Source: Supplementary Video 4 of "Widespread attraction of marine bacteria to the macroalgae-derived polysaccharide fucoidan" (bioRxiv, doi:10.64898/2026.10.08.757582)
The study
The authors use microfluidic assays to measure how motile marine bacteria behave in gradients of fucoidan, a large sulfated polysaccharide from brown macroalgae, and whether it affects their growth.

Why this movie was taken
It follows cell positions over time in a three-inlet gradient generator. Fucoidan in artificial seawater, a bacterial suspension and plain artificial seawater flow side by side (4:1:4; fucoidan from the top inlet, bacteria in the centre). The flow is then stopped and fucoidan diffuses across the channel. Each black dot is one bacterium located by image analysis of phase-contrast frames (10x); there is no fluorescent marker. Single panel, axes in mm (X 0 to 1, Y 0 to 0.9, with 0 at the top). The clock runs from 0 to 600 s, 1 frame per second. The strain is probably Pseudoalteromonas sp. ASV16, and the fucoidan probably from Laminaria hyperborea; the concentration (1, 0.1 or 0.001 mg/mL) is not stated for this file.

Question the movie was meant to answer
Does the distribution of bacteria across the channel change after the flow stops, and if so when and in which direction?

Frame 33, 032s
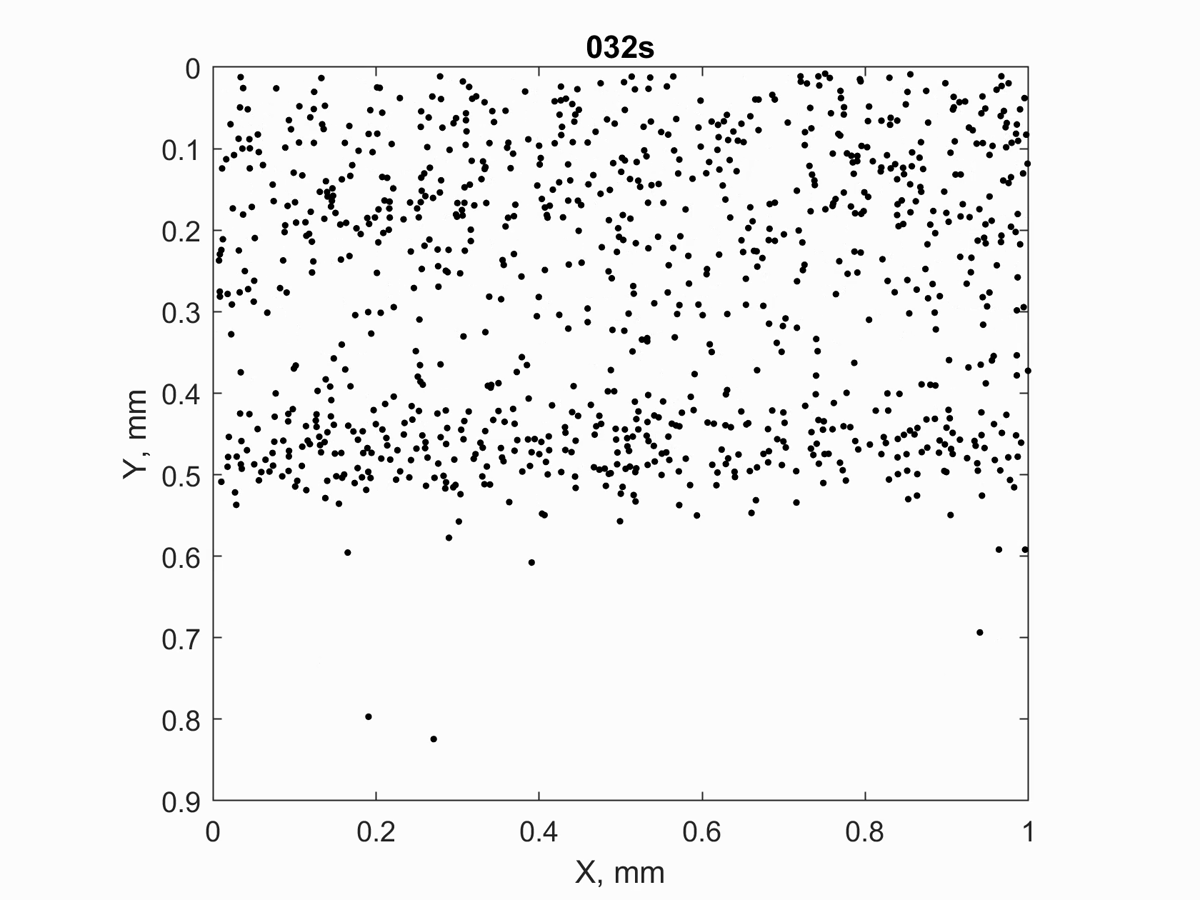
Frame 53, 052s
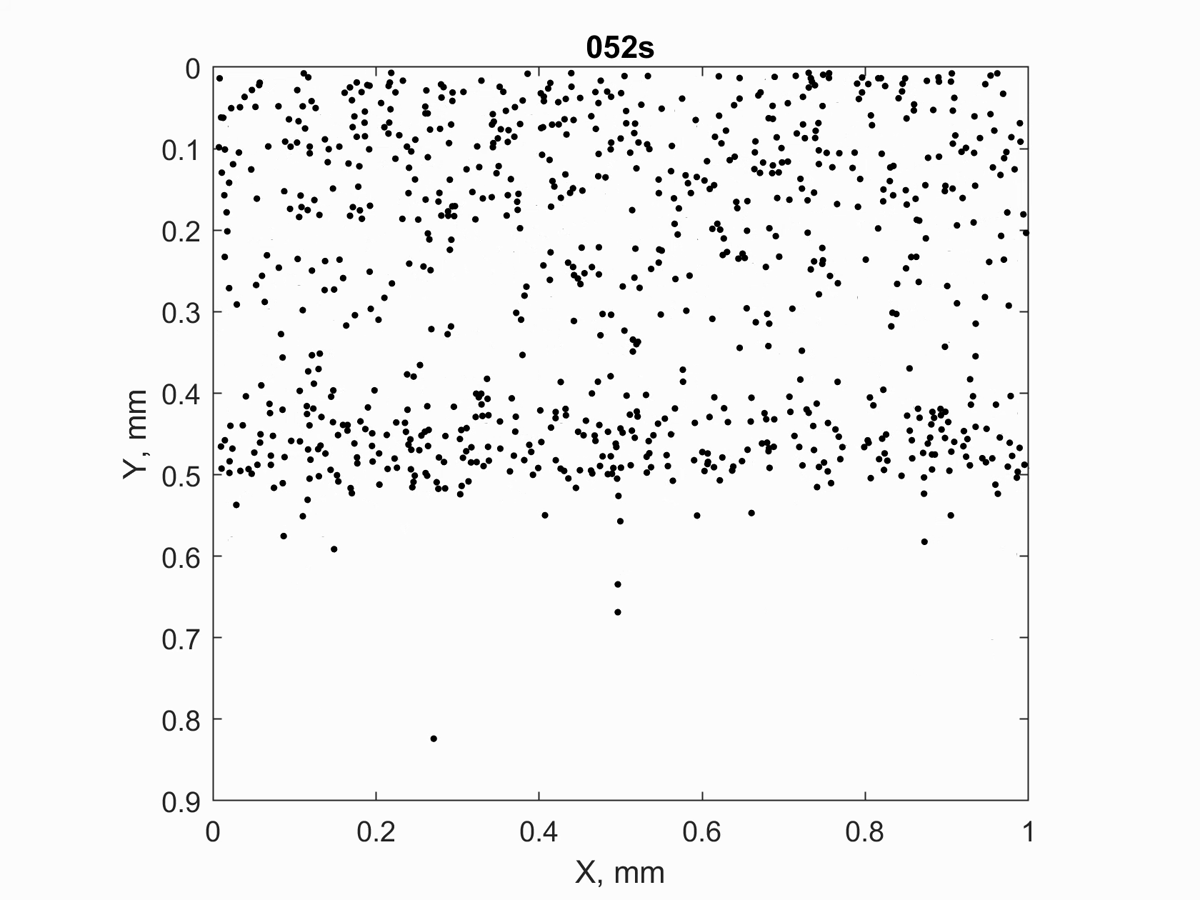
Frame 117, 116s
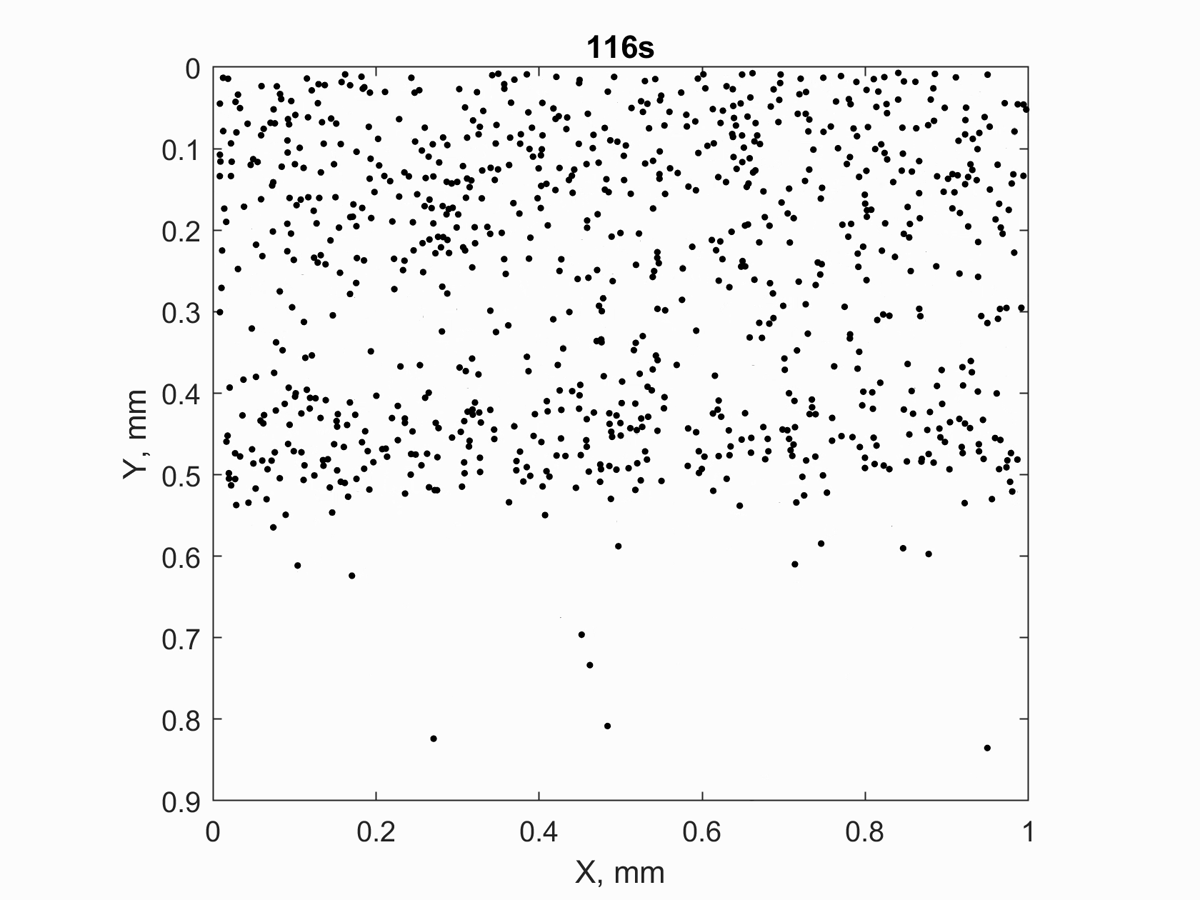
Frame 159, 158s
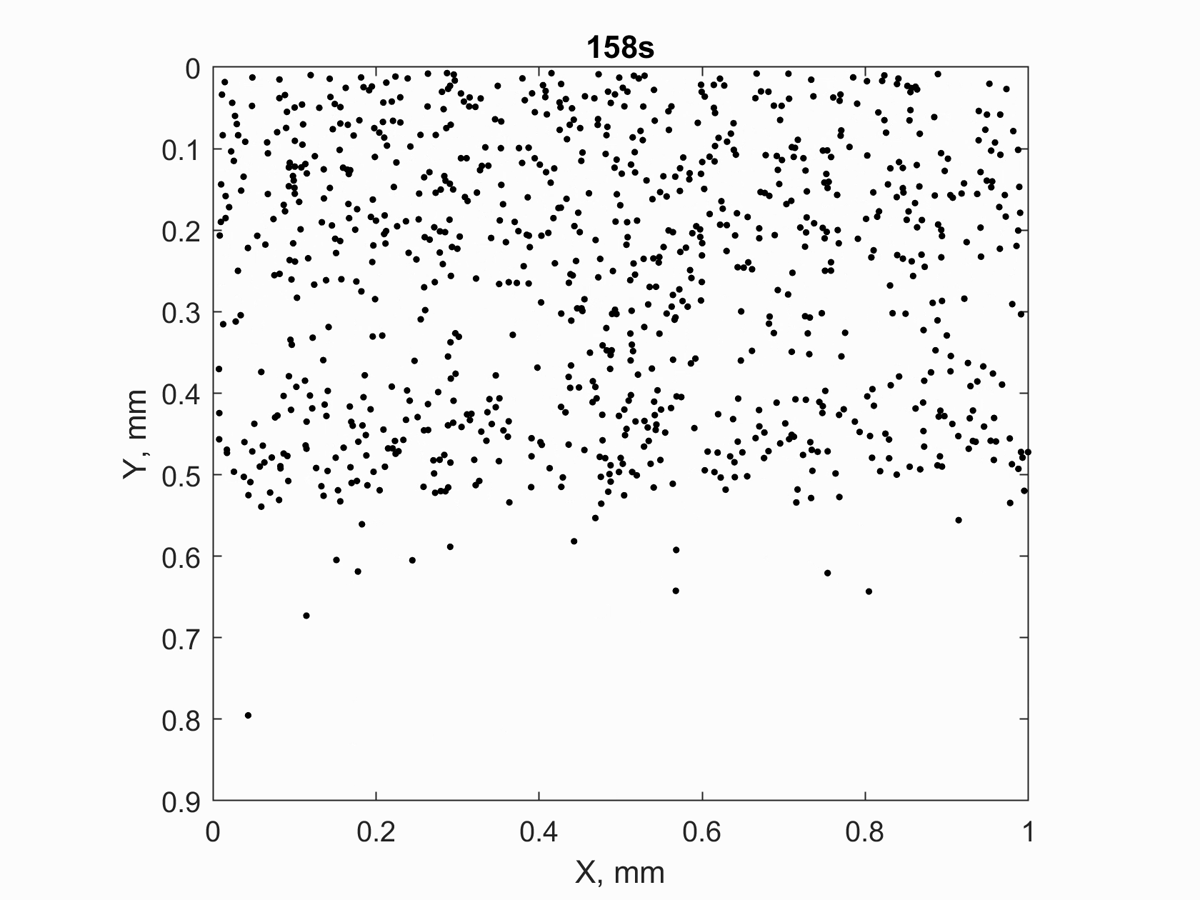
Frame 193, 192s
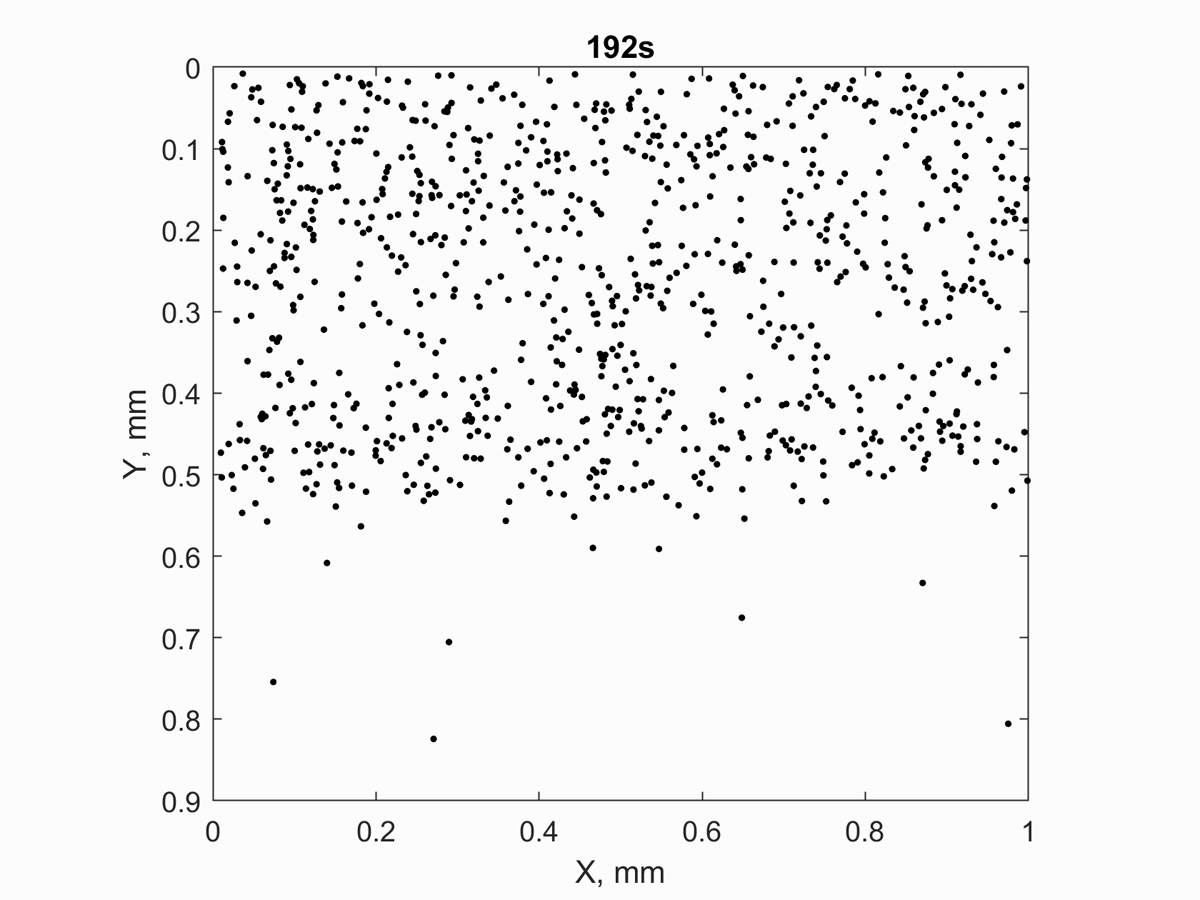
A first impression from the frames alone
Cell clumps creep away from fucoidan while the slow band's peak shifts toward it. Frames: group B sits near Y 0.39-0.40 mm at 32-34 s, about 0.41 at 52-84 s, about 0.425-0.43 at 102-116 s, then about 0.43-0.44 to 600 s. Group A appears near 0.335-0.34 mm at 34-52 s, about 0.355 at 188-204 s, about 0.365 at 292 s and about 0.375 at 406-600 s. These are eye readings from contact sheets, so errors of 5-10 µm are likely and identity across gaps is assumed. The apparent motion is slow, decelerating and toward plain seawater, by roughly 30-40 µm. The band's peak moves some 40-50 µm the other way. A stuck cell near X 0.27, Y 0.825 keeps its place to about 274 s, which argues against stage drift. The notes call the groups attached and do not report this motion. Inference: one uniform cross-channel flow cannot give both directions. A buoyancy-driven overturning could, with denser fucoidan solution sliding along the floor toward seawater and return flow above. So could diffusiophoresis or diffusio-osmosis in the charged-polymer gradient, acting differently on wall-bound clumps and free cells.

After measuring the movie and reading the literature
Clumps and loose cells drift opposite ways slowly
In one movie, three of three clumps of non-swimming bacteria crept away from a concentrated seaweed sugar while loose non-swimming cells on average crept toward it, probably because the liquid itself is slowly moving, though the cause was not tested.

What could not be tested comes first. Nothing here measures cell height, liquid density or channel depth, and there is no fucoidan-free movie or second movie at this concentration. The cause of the drift is therefore inferred.

The drift itself is seen. Swimming cells leave for fucoidan quickly; the band that remains is rich in slow cells carried by the liquid. Three of three clumps I followed crept toward seawater: B by about 54 um, fast for 100 s and then almost stopping, A1 by 15 um before it was lost, A2 by about 44 um. The reader's group A joins A1 and A2. Forty-nine stuck dots stay put (29), so the picture does not drift.

Loose slow cells on average go the other way: 0.16+-0.035 um/s toward fucoidan in the band in the first minute, n=45, weakening later (29). Neighbours differ persistently. In the first minute 35 of 95 tracks head inward in both halves, against 26 by shuffling; only 7 head outward, which is not a significant excess. In the second minute 14 of 105 head outward against 8 expected (40). After that neither direction is in excess, although a correlation between halves returns at 300-450 s, even far from the band (30), and I cannot explain it.

The movie looks like Fig. S7A, 1 mg/mL, and Video 5 like 0.1 mg/mL (7, 21). Video 5 shows no persistent differences (r=-0.11) and no band shift, though it has a small outward drift in the first minute and no stuck reference (29, 40).

I favour slow overturning, with denser fucoidan solution sliding outward along the floor, at 0.45. The estimate of 0.1-0.2 um/s needs an assumed 100 um depth (32). My depth test went partly against it: the cells moving fastest along the channel, presumably at mid-height, should not drift across but do, and those near walls are mostly inward (31). Motion driven by surfaces in a polymer gradient (0.3) has similar speed; beads retreat from 1 g/L polyelectrolyte at about 0.1 um/s (38). Leftover flow and weak motility remain possible.

The paper does not report this. Figures 3, S7, S9 and S10 (9, 21, 41, 42) show snapshots, index and diffusion only, and its simulations assume pure diffusion (16). The drift is far slower than swimming and should not change the attraction result; it matters for reading the central band. Solute-driven flow is known, so this is a new case of a known kind, resting on one movie. Beads at several heights, a flipped chip and a density-matched control would decide the cause.

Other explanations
1) Diffusiophoresis and wall diffusio-osmosis in the charged-polymer gradient, about 0.3. For: charged beads move down a 1 g/L NaPSS gradient at 0.07-0.12 um/s (PMC11194826), the clumps' direction; wall slip outward with return at mid-depth would fit the fast cells drifting inward (31). Against: exclusion phoresis alone sends all particles one way; supposedly near-wall single cells are mostly inward. 2) Residual or leakage flow after stopping, about 0.15. For: streamwise flow of 1-2 um/s that reverses (17, 29); Video 5 shows +0.08 um/s toward seawater in the band at 0-60 s (+0.12+-0.03 at Y 520-900), perhaps a tilt of about 2 degrees, untested. Against: one uniform flow cannot move clumps and cells oppositely. 3) Weakly motile cells responding to fucoidan, about 0.1: no direct test; would explain inward bias and variety among cells. 4) Tracking or stage error, <0.03 for the whole effect (stuck dots, mirrored frames); the identity error in group A is real. 5) Swimmers rejoining the band may add to the all-dot band shift; the slow tracks drift as well.

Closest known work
Nearest opened: PMC11194826 (passages): charged beads in 1 g/L polyelectrolyte gradients move to lower concentration at 0.07-0.12 um/s. Same: direction and order of speed of the clumps. Differs: beads, dead-end channel, low salt, one direction. Left as new: opposite mean drift of clumps and loose non-motile bacteria in a stopped three-stream chemotaxis assay in seawater, one movie. Tried but not available: PMC7568292 (Williams et al. 2020, title 'Diffusioosmotic and convective flows induced by a nonelectrolyte concentration gradient'), by its title probably closer to the mechanism. Not opened, listing only: PMC9933534 (34), PMC10700628 (36), PMC10365836 and PMC11393045 (33).

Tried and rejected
First dot detector used a wrong radius (6), redone (13); some touching dots are missed. First tracker too strict (28), relaxed (29). Mean displacement at 10 s lag (17) shows little cross drift: up to -0.9 um per 10 s in the band at first. Depth from streamwise speed: inconclusive and partly against overturning (31). Claim that single cells stream both ways in the first minute: narrowed, outward excess not significant then (40). Claim that the mixture fades within 2-3 min: narrowed, correlation returns at 300-450 s without a sign excess (30, 40). Videos 1 and 2 not analysed (23, 24). Video 6's last frame has a different axis; not used as control.

